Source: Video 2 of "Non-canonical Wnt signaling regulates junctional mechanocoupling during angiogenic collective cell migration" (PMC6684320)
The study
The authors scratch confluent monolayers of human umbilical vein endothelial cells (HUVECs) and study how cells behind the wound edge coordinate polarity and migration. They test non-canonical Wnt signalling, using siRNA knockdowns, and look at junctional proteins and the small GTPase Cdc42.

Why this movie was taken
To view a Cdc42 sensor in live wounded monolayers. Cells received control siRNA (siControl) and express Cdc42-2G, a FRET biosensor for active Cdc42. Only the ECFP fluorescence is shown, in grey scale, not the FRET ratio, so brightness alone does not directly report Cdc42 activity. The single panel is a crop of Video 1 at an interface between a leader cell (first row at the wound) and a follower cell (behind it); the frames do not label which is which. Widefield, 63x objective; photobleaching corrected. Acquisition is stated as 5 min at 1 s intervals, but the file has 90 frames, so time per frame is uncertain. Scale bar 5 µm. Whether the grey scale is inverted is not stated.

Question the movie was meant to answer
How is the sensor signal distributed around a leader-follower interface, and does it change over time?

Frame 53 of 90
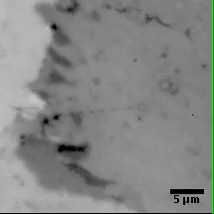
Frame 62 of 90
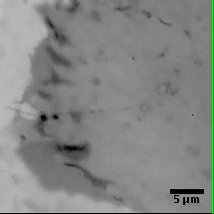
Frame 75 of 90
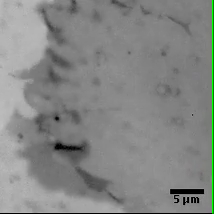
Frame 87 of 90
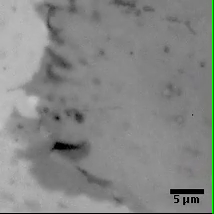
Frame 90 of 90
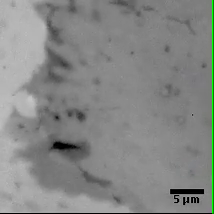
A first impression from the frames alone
Folds at separate sites loosen together as the sheet spreads and several re-condense as it withdraws. Seen: around frames 62-69 the sheet is at its broadest, while the bar becomes ragged, the deep strands break into fragments, the middle wedges are pale and the outer bead then disperses. Around frames 77-84 the sheet is withdrawing, while the bar thickens, a dense bead and strand reappear at the old outer-bead site, the far marginal strand darkens, and a new dense dot appears deeper in the cell. The notes treat fold turnover as local and call membrane supply weakly supported. This timing instead suggests a partly cell-wide exchange. Inference: folds may act as a shared membrane reservoir coupled by tension or contractility, so the sensor pattern could follow spreading rather than Cdc42 recruitment. The match is imperfect: the outer bead is dense at 62-67, and a slow overall fade lies underneath. A focus shift could sharpen several sites at once.

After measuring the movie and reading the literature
Most cell-edge folds fade rather than move together
In one blood-vessel cell, only two of seven bright edge structures that were present beforehand thinned when the front flap was widest and then partly recovered, so the movie does not show a membrane store shared across the cell.

What this movie cannot test comes first: it has no membrane marker, z-stack or tension measurement, and it holds one cell and one widening-and-withdrawal episode. It can show timing, not cause.

The cell's front carries a thin sheet lying across its neighbour. Dark means more sensor, and repeated frames leave 72 distinct images. The first reader proposed that separate folds loosen when the sheet is widest and re-form as it withdraws, like a store shared across the cell.

Part of this is visible. The upper sheet is widest from frame 62 to about 73 and then loses 7%. Two of seven pre-existing structures, the bar and the deep strands, weaken then and partly recover. A new deep dot appears later. The other five sites do not dip and recover in window means; the outer bead is strongest when the sheet is widest, though its site rebounds briefly at frame 82.

The evidence for coupling is not nothing. Bar, strands, total fold signal and the composite of all sites run opposite to upper-sheet area at about -0.5, with p from 0.02 to 0.07, uncorrected. Bar and strands keep that sign in both halves, and focus measures do not explain it. A true correlation of 0.5 would be detected only 39% of the time, so a local exchange involving these two remains undecided.

A shared store is a larger claim and the data do not carry it. Remove bar and strands and the composite's link to sheet area falls to -0.12 (p = 0.56). Sites correlate with each other at chance (-0.03), in a test that would find a shared signal carrying 20% of the variance 85% of the time; a weaker one could be missed. Total fold signal declines from 116k to 84k to 71k, with no rebound. The bar begins recovering before most of the withdrawal. In Video 1 the whole footprint shrinks steadily at five thresholds while the front grows and then withdraws slightly. I withdrew a further argument, from whole-cell correlations, because its sign changes with threshold. One neighbouring cell loses folds and front area together, a weak contrary case. Videos 3 and 4 were not measurable.

The best reading is mostly local turnover on a long fade that may mix flattening with slow defocus or bleaching. The passages and figures opened treat the signal as Cdc42 activation and do not relate folds to sheet area. Unfolding during spreading and HUVEC lamellipodia cycling are already described.

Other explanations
1. Membrane store shared across the cell, coupled by tension or contractility: about 8%. For: the -0.5 correlations of total and composite. Against: 2 of 7 sites, chance coherence, opposite outer bead, no net rebound, a footprint that does not cycle.

2. Exchange between the front sheet and bar plus strands only: about 19%. For: same sign in both halves, strands p < 0.001 in the difference test. Against: p = 0.07 each in the main test; bar recovers before most withdrawal. Power at r = 0.5 is only 39%, so this is undecided, not excluded.

3. Focus or z change behind the bar and strand timing: under 5%. Removing ring and deep-texture sharpness leaves -0.50 and -0.57; rings do not sharpen at 77-84. In-plane sharpness is an indirect focus measure. Slow defocus, bleaching or noise stays possible for the long fade, because sharpness also drops in other cells.

4. Bleach correction or clipping: cannot make local reversals, since the cell level is steady at 127-130, but may shape the fade. The bar is clipped at zero, which blunts its amplitude.

5. Cdc42 recruitment or activity: not separable here; ECFP alone does not report activity and no ratio time course was measured.

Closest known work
Nearest opened paper: PMC5575107. Neutrophil surface wrinkles are lost during spreading and phagocytosis and act as the membrane reservoir. Same: the proposed mechanism. Different: cell type, sub-resolution wrinkles, measured by subdomain FRAP. What would be left as new is only the site-by-site timing of two endothelial structures against a local sheet, which is not established here.

PMC3728925 (opened): epithelial cells draw excess area from folds as they spread, with tension from AFM. Same concept; no local fold timing.

PMC4320108 (opened): HUVECs in monolayers protrude and withdraw local lamellipodia around the perimeter. Same cell type and sheet behaviour; a fold reservoir was not seen in the passages read.

Search openings only: PMC5738342 and PMC7815704 (junction-associated intermittent lamellipodia); PMC11580022 (tension spreads fast or slowly depending on cell type).

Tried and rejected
Withdrawn from my first version: the argument that folds correlate positively with whole-cell area. Its sign depends on the threshold (bar +0.50, -0.47, +0.11, -0.19, +0.39 at five thresholds; total +0.35, -0.46, +0.10, -0.20, +0.21), so it supports neither side. The steady footprint shrinkage survives all five thresholds, but its size does not (about 4% to 1%).

Also: plain whole-cell segmentation merged with a neighbour and was replaced by a clipped mask. Area fractions 0.3 to 0.6 and a fixed level agree. Quadratic, high-pass and difference detrending agree in sign for bar and strands; the difference test used about 60 dependent shifts, so its small p values are reported but not relied on. The lower sheet does not follow the upper one (r = 0.25; high-pass -0.01), so "the sheet" here means the upper front only. The neighbour's +0.37 had no p value and is weak. Searches for membrane-cortex folds found no closer match.

Tests that cannot be run: inert membrane marker, z-stack, tension probe, further cells.

